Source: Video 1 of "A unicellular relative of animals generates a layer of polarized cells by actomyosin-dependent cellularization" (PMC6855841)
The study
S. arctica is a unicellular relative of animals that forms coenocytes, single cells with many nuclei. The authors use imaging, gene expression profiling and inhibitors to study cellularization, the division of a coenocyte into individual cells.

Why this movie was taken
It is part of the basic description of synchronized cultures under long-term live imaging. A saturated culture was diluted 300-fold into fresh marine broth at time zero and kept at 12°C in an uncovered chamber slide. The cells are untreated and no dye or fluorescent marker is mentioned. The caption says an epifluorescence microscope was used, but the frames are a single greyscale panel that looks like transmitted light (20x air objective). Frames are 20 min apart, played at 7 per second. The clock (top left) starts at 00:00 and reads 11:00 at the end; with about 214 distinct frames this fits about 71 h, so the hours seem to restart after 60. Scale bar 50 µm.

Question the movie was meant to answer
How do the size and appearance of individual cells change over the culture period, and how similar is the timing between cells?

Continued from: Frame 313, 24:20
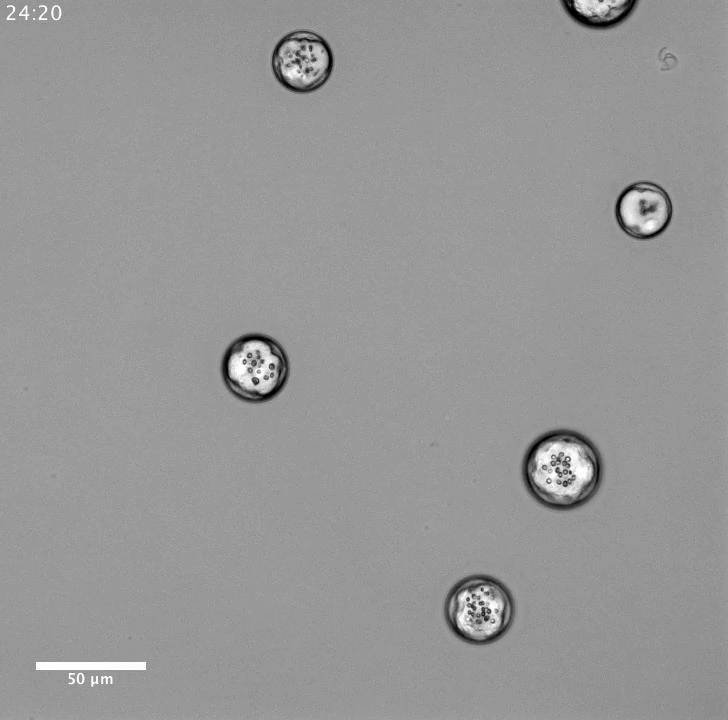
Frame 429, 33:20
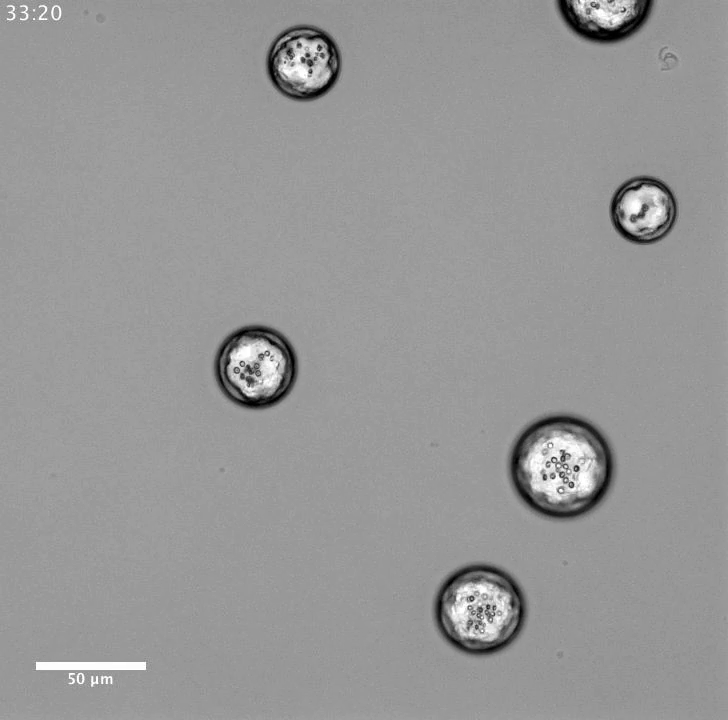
The coenocytes are still growing without dividing, and their sizes keep diverging. Over nine hours all five fully visible cells widen steadily, from about 26–36 to 30–46 µm. As spheres, the largest and lowest cells slightly more than double in volume, while the mid-field gains about four-fifths, the top two-thirds and the smallest only about half. The earliest notes found similar proportional growth; the two fastest cells now clearly pull ahead, although the thicker defocused rim of taller cells may exaggerate this. The smallest cell may have less biosynthetic capacity, or simply lag.

Growth does not visibly bring more dark inclusions: the largest cell shows roughly twenty at both ends, still rearranging. This fits a fairly stable set of droplets or granules better than structures doubling with each nuclear cycle.

The lowest cell's two broad side lobes give way to several smaller scallops, and the largest cell's interior becomes more mottled, probably as peripheral cytoplasm spreads over the vacuole. The smallest cell's edge is also scalloped by 33:20. None of these scallops deepens into partitions, and no cell releases offspring.

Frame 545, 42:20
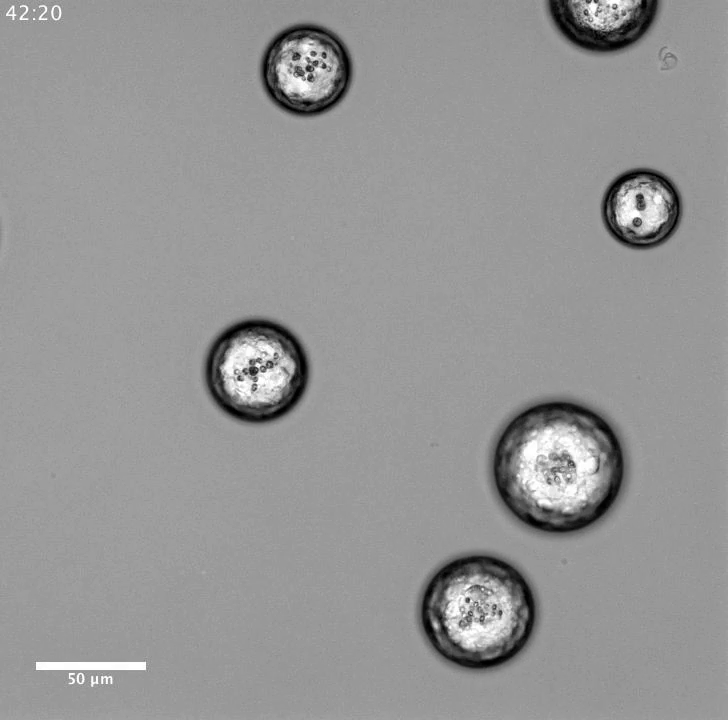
The coenocytes are still enlarging exponentially without dividing. Over nine hours all five fully visible cells widen steadily, from about 30–46 to 36–59 µm. As spheres, the largest, lowest, mid-field and top cells roughly double in volume, while the smallest gains about two-thirds. The smallest cell therefore shows no sign of approaching arrest, but it falls further behind. Since 00:00 volumes have risen some 14- to 32-fold, a sustained increase that must come mainly from biosynthesis and wall building.

The clear interior is being replaced by a finer, crowded texture. Discrete scallops give way to a mottled peripheral band, and the largest cell fills with bubble-like profiles. Cytoplasm, vesicles and perhaps cortical nuclei probably now coat more of the vacuole, though greater cell depth also blurs the rim and likely fades its central inclusions. The mid-field cell now, at 46 µm, resembles the largest at that size nine hours earlier, so texture seems to follow size more than elapsed time. No regular partitions or release are visible.

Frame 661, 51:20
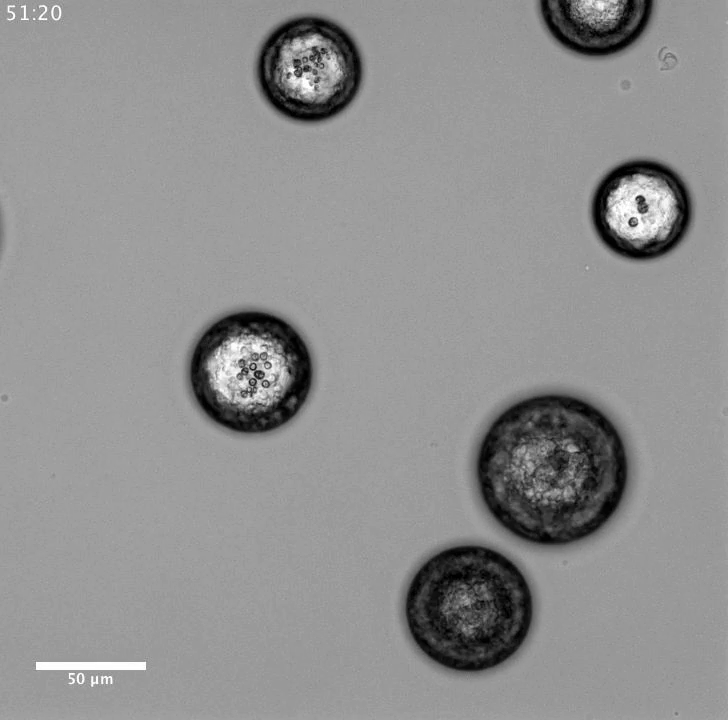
The two largest coenocytes are ending growth and reorganizing their interiors, probably entering cellularization, and the top cell is braking too, while the mid-field and smallest cells keep enlarging. The lowest cell levels off near 57 µm by about 48:00 and the largest near 68 µm by about 49:40, after rising from 51 and 59 µm. The top cell drops from about 1 to 0.3 µm per hour after 48:00, although it is only 46–47 µm wide.

As the two largest near their plateau, coarse bubble-like profiles give way to a finer, darker, granular texture and the inclusions become obscured; the top and mid-field cells dim more mildly. Cytoplasm and vesicles probably crowd together, scattering more light. The change takes hours, whereas membrane furrows in other recordings of this species ingress for only about 40 min (PMC13710129), so it more likely reflects preparation than the furrows themselves, and no partitions are resolved. The partly visible cell darkens by 46:40 and then brightens centrally, so it may be ahead.

The lowest cell darkens slightly before the larger one, and a much smaller cell brakes almost as early, so size alone does not set the timing, which weakens the previous note's size-based reading. The smallest cell now doubles in volume (36 to 45 µm), so it is no longer falling behind. Onset differs by no more than one to two hours in the largest pair. No cell releases offspring.

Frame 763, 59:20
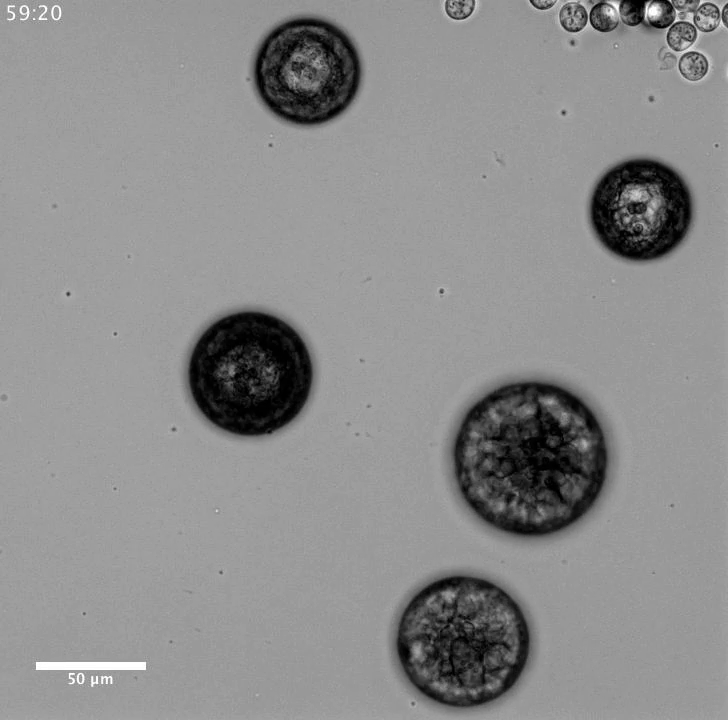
The largest and lowest coenocytes have divided their interiors into many cells, visible as polygonal compartments by 59:20, but have not yet released them. Their interiors first settle into concentric layers: a lighter outer band brightens while a dark ring moves about 2–4 µm inward by 56:00. Each then reorganizes within one or two frames, the largest by 57:00 and the lowest by 57:20, with bright patches around a dark centre. Other work describes such a "flip", when the newly closed cells abruptly detach from one another, and finds that the furrows take only about 40 min to reach it (PMC13710129). Here, too, ingression probably fell in the last hour, not during the long darkening. Afterwards both cells swell, from about 67 to 70 and 57 to 60 µm, perhaps as the new cells round up or take in water.

The partly visible cell runs the same sequence about five hours earlier: it flips between 51:40 and 52:00, and between 54:40 and 55:00 its wall opens. Its round offspring are 10–11 µm across at 55:20 and about 13 µm by 59:20, so they enlarge at once.

The other three now slow to near arrest at about 46–58 µm. Darkening is half complete near 54:20 in the top cell, 55:00 in the mid-field and 57:40 in the smallest. Final volumes span about threefold, yet these transitions fall within hours, arguing against a fixed size threshold. A nuclear-cycle timer (PMC6013282), or the ratio of nuclei to cytoplasm shown in other work to control cellularization (PMC13710129), could explain this.

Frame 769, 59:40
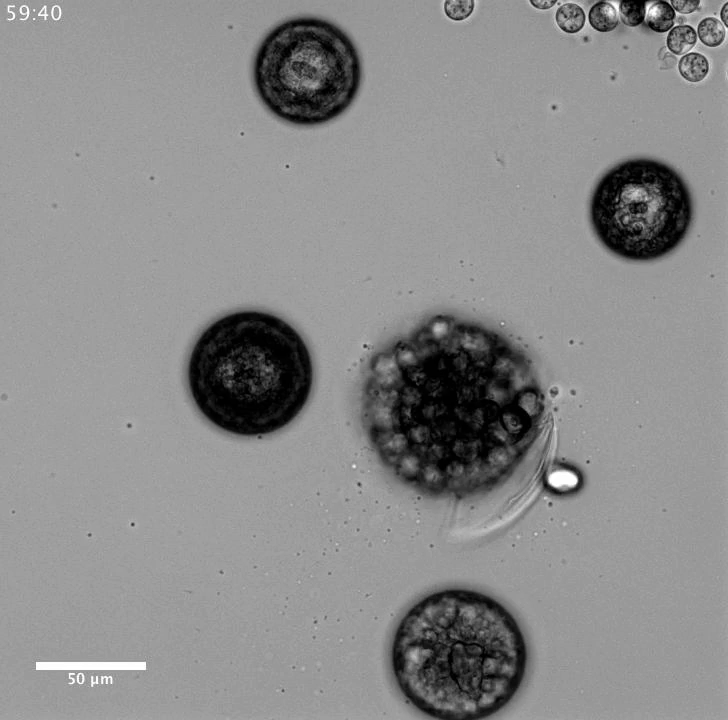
The largest coenocyte has burst, freeing its offspring within one 20-minute interval. Its polygonal compartments are now a mass of rounded cells, each roughly 10–14 µm across, beside an empty, folded remnant of the parental wall. The mass has moved about 40 µm out of its former position and spans about 82 µm, against 70 µm inside the swollen wall just before, so the offspring were probably packed under compression. Fine debris scatters around it and the lowest cell shifts about 6–7 µm away, both suggesting a forceful discharge. The swelling that preceded it points to internal pressure from rounding or water-absorbing cells, perhaps with local wall weakening. The offspring leave as one cluster, perhaps through residual adhesion or walls still in contact; in other work each new cell builds its own wall between flip and release (PMC8963540). The bright oval body by the wall is unidentified.

Release comes about 2 h 40 min after the abrupt reorganization and nearly five hours after the partly visible cell's release. The lowest cell, which reorganized almost alongside the largest, rearranges its compartments and keeps swelling but stays enclosed, so release is not perfectly synchronized. The other three remain dark and undischarged.

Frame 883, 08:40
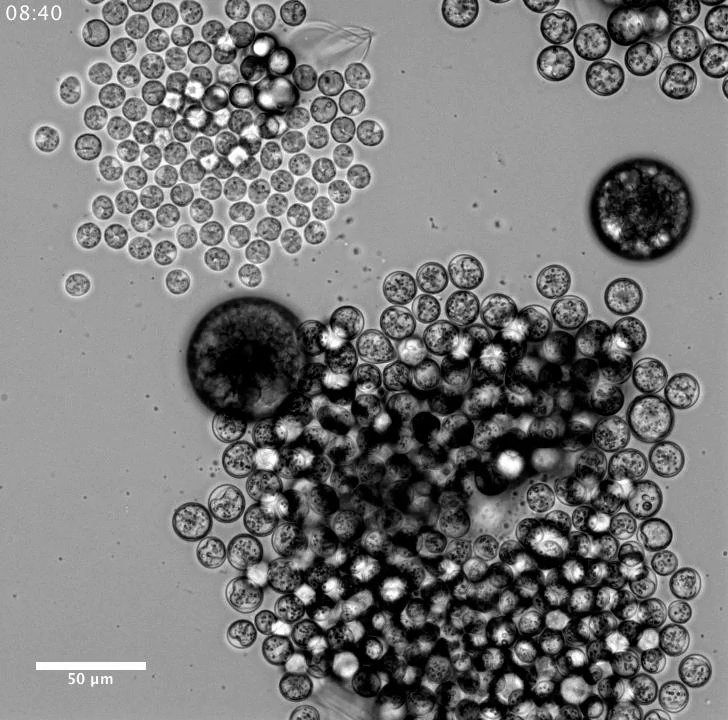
The colony now passes through cellularization one coenocyte at a time, while the first offspring already begin a new growth cycle. The clock has restarted, so this spans nine hours. The lowest cell, swollen to about 62 µm, bursts by 00:40. The top cell keeps its dark, layered interior until 03:00, reorganizes abruptly by 03:20, widens from 48 to 51 µm as compartments clear, and bursts by 06:00, leaving a folded wall and roughly a hundred cells of 10–12 µm. The mid-field cell reorganizes by 07:20 and the smallest by 08:00, but both remain enclosed. The six flips therefore span about 16 h, and the four releases 11 h so far, so synchrony is looser than I suggested. From flip to release, however, each of the four took only 2 h 40 min to 3 h 20 min, so most of the spread arises before the flip. The 58 µm mid-field cell lags the 48 µm top cell, so size does not strictly set the order.

Offspring of the largest cell spread out within an hour of release, so adhesion between them is probably weak. The earliest-released offspring widen from about 13 to 17 µm, about doubling in volume, with distinct inclusions. A few offspring are oversized soon after release, one of the largest cell's being about 17 µm at 00:40 against 10–13 µm for its siblings, and may have inherited several nuclei through uneven partitioning.

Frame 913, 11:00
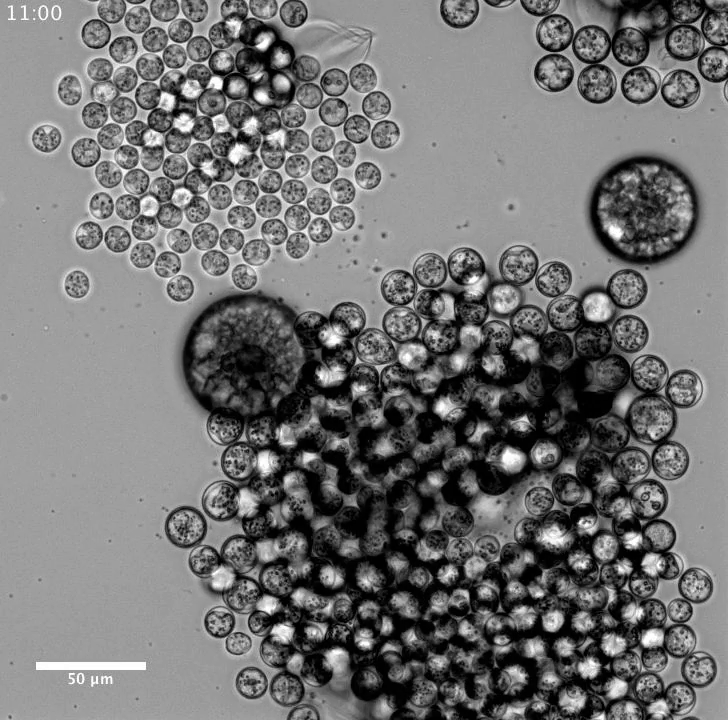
The last two coenocytes are still sorting their interiors into separate cells, while offspring released earlier have resumed growth. In the mid-field cell, the dark, radially streaked interior lightens gradually from 09:00, leaving a mesh of compartments around a shrunken dark centre. The smallest cell's bright peripheral patches spread inward until small, cell-like outlines fill most of it. The new cells are probably rounding and separating within the wall. The smallest cell also widens from about 47 to 49.5 µm, mostly after 09:40, the kind of swelling that preceded the three fully visible ruptures, so its wall is probably coming under pressure. The mid-field cell may swell too, but neighbours obscure its edge.

Neither wall opens by 11:00, 3 h after reorganization in the smallest cell and 3 h 40 min in the mid-field cell. The smallest is still within the 2 h 40 min to 3 h 20 min taken by earlier releases, while the mid-field cell is already slower than all of them. Release therefore spans at least 16 h and remains incomplete: synchrony holds within hours, not minutes.

The earliest-released offspring now reach about 18 µm, and one unusually large cell from the largest coenocyte widens to about 22 µm. The top cell's later brood remains near 12 µm, so parental timing differences carry into the next generation's growth.

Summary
Each *S. arctica* cell grows as one undivided coenocyte, divides its interior into many cells, then opens its wall to release them. After dilution the cells enlarged without a visible lag or pause, from about 15–19 µm at 00:00 to 46–68 µm, roughly a 20- to 50-fold rise in volume. Nuclei presumably multiplied, but none could be counted. Until about 42:20 cytoplasm shifted reversibly around a clear, possibly vacuolar interior. From about 46:00 growth levelled off, first in the largest cells, and interiors darkened over hours. Each interior then reorganized abruptly, within one or two frames, into compartments: the known "flip" (52:00 in the partly visible cell, 57:00 and 57:20 in the two largest, then 63:20, 67:20 and 68:00, counting on past the clock's restart). Other work finds that actomyosin-driven furrows close in about 40 min before the flip (PMC13710129), so membrane ingression, unseen here, probably occupies only the end of the darkening. Compartmented cells swelled by 4–10% in diameter before bursting. The partly visible cell released by 55:00, the largest by 59:40, the lowest by 60:40 and the top cell by 66:00. By 71:00 the last two remained unopened, while early offspring were growing again.

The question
The movie answers the question partly. Size and appearance are clear: undivided coenocytes enlarge (00:00, 11:40, 14:20, 42:20), darken (about 46:00 to 59:20), flip and become compartmented (59:20), swell, and release small cells (59:40 and the final 11:00 frame, about 71 h). Timing is similar within hours, not minutes. Growth runs in parallel for more than 40 h, and the five fully visible cells darken by a fifth between about 46:40 and 55:20. The six flips span 16 h, so differences widen before the flip. After it, the four released cells each took 2 h 40 min to 3 h 20 min, but the mid-field cell was still closed after 3 h 40 min. Six cells, one cut off by the field edge, are too few to measure population synchrony. Without markers, nuclear number and the start of membrane ingression cannot be timed.

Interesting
1. Final volumes differ about threefold, and a 48 µm cell flips and releases before a 58 µm one, so size alone does not set the order. Other work finds a nuclear-division timer independent of volume (PMC6013282) and control of cellularization by the ratio of nuclei to cytoplasm (PMC13710129). A cell that grew large for its nuclear number would then be late, as the mid-field cell may be. I am fairly sure of the pattern and unsure of the cause. Counting labelled nuclei against volume at each cell's flip would test it.

2. Dark inclusions barely multiply while volume rises many-fold; the smallest cell shows three at 00:00 and still three at 58:20, two of them visible until just before its flip. They may be inherited reserves. Offspring contain many small granules, so reserves may be dispersed or remade. I am fairly sure of the first point and unsure of their identity; lipid dyes and tracking would help.

3. Some offspring are oversized. One from the largest cell is already about 17 µm within an hour of release, against 10–13 µm for its siblings, and reaches about 22 µm; the top cell's brood also includes a large one. Uneven partitioning could give them extra nuclei, and newborn cells with two or four nuclei are known (PMC6013282), though fusion is possible. Imaging membranes and nuclei through release would decide.

